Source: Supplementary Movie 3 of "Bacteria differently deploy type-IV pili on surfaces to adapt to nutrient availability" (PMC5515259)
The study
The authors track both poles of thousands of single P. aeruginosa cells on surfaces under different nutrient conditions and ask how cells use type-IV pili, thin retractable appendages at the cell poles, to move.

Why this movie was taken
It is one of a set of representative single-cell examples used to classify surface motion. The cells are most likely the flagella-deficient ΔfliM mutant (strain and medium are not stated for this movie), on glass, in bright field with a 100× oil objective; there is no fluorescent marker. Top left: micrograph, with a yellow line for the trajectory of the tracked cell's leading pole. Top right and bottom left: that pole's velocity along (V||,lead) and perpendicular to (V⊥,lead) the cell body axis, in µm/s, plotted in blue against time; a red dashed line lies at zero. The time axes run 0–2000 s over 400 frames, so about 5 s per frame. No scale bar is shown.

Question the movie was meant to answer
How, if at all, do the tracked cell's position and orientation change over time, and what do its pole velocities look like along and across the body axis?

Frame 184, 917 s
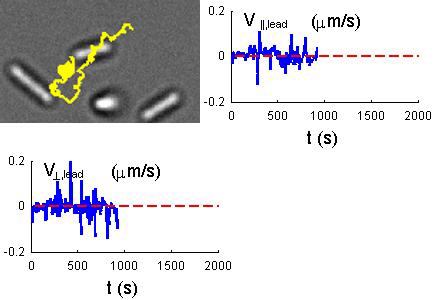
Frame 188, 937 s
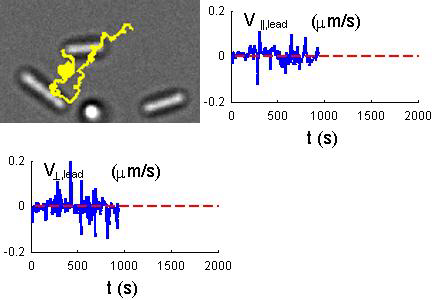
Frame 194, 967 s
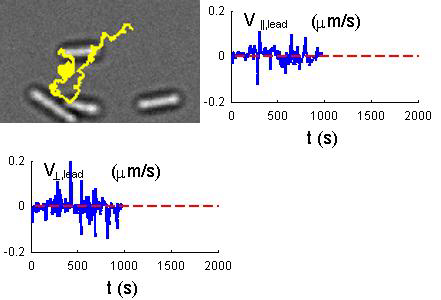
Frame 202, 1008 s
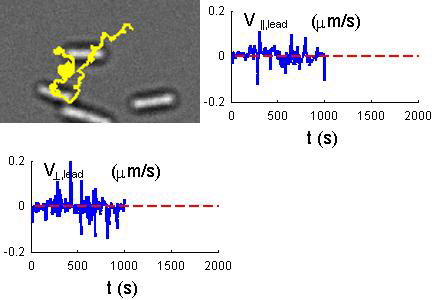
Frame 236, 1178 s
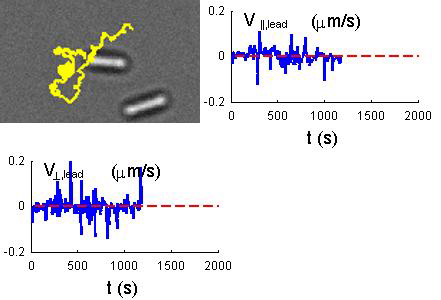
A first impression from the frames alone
After contact, the shorter cell appears to run backward along the strip of glass the long cell has just crossed. Seen: at 912–937 s the long cell lies diagonally just inside the field edge and glides toward the upright cell. At 1028 s, after the two have met and parted, the shorter cell lies on nearly the same line at nearly the same angle, moving the opposite way. By 1083 s it is leaving near where the long cell came in. The notes report only that the pair slid apart. Established: P. aeruginosa can deposit Psl polysaccharide trails that bias where later cells move. Inference: the shorter cell may have turned onto a fresh trail and followed it. One crossing cannot exclude coincidence, or simple alignment along the partner's flank during contact, which would by itself set the exit direction.

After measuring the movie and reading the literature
Brief path overlap after two bacteria collide
In the one encounter filmed, the shorter of two bacteria left for about 45 seconds over glass the longer one had just crossed and then drifted off that line, which a collision turn plus chance explains about as well as trail following.

What is missing comes first: there is one encounter, no Psl stain, no psl mutant and no second pair. The cause of the short cell's exit is untested and cannot be tested with these files.

The event itself is real (1 of 1). A long cell enters at the left edge, glides toward an upright cell and touches it at about frame 190. The upright cell tips over, and the two slide past each other antiparallel until about frame 201. The shorter cell then runs left and up and leaves the field at frames 213-218.

How closely do the tracks match? For about 45 s (frames 201-210) the short cell's leading pole lies within 1.6 px of an earlier axis of the long cell, and at frames 203-206 its angle (33-38 degrees) matches the long cell's there (35-37). Against this, the distance to the path of the long cell's trailing pole is 4-11 px at frames 201-206 and within 2 px only at 207-210. After frame 210 both measures show the tracks parting, by about 10-12 px. By the Fig. 1 scale this is 0.5-0.6 um, still under one cell width (width is established knowledge).

Does it mean trail following? Alignment along the flank alone is disfavoured: under 0.1% of 4000 simulated exits match at the measured turning rate, though 1-7% do if turning is two to three times noisier. So the cell really turned. But it turned with its rear tip about 0.6 um from its partner's, so a pivot is possible (inference). The long cell swept a fan of poses; straight exits at 40-55 degrees would match better than the real one, and 4-12% of exits with broad starting headings match as well. For one event chosen after the fact, that is weak evidence. When clear of its partner the cell left the line.

Other movies add little: 0 of 5 show such a pair in sampled frames. In Movie 5, 1 of 1 cells crossing an older path did not follow it, apart from a brief near-alignment at frame 161.

The source paper does not describe the encounter in what I read; Fig. 1d stops before it. Figs 2 and 4 and the supplementary figure pages were not viewed. Touch-turn, collision reversal and Psl trails are in print; the original Psl paper was not available.

Verdict: a real but ordinary collision exit, with trail following neither shown nor excluded.

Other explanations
1. Following a fresh Psl or other trail (about 10%). For: the turn onto the long cell's angle and the overlap for about 45 s. Against: n = 1, chosen after the fact; the first part is set by contact; the single-line match is within 2 px in only 4 frames; it leaves the line once free; no marker; the one Movie 5 crosser did not follow an older path.
2. Alignment along the partner's flank alone (about 4%). For: flank contact at frames 193-201. Against: it predicts an exit near 8-16 degrees, while the net lead-pole heading is about 35 degrees up from leftward. Starting along the body axis (12 degrees), under 0.1% of 4000 simulated exits match at the measured turning SD of 4 degrees per frame. This depends on the assumed turning: 1-2% match at SD 8 and 2-7% at SD 12.
3. Flow or stage drift (about 5%). For: flow was used, and nothing fixed in this panel allows a test. Against: the two cells move oppositely while the tracked and right-hand cells stay near place (by eye).
4. Tracking or overlay artefact (about 3%). For: the yellow line covers frames 197-203. Against: the body is visible in the red channel and clear after frame 203.

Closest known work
Nearest opened: PMC11868832 (passages), touch-turn and touch-upright collision responses in P. aeruginosa (N = 120 wild-type collisions). Same: a cell turns in the plane after touching another. Differs: in the passages read, exit paths are not compared with the partner's prior path.
- PMC13556220, opened (passages): twitching cells leave Psl trails, important in microcolony formation. Differs: mucin-induced and stained.
- PMC10519157, opened (passages): twitching cells reverse spontaneously or upon collision. Differs: no partner-track overlap in the passages read.
- Zhao et al. 2013, Nature (PMC4109411), Psl trails: tried, not openly available, so known here only through citing papers and background knowledge.
- PMC4881031, Myxococcus stigmergy: title and opening only.
Left as new: only the juxtaposition, in one event, of a collision turn and a partner's fresh path; not a demonstrated behaviour.

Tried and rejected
- Segmentation including the white panel border merged the long cell with it; repeated with the image cut at row 119.
- Nearest-axis distance alone looked very strong (0.1-1.6 px) but is lenient; trailing-pole path distance was clearly weaker, and heading sweep and random-walk nulls were added.
- Straight exit along the flank as the full explanation: disfavoured, not excluded, since it depends on assumed turning noise. My earlier "0 of 4000" came from a rounded output; it supports only under 0.1%.
- That the gap exceeds a full cell width: rejected after calibration.
- Movie 5 control: one crossing only, an older path, a different cell, unstable segmentation near the field edge after frame 167.

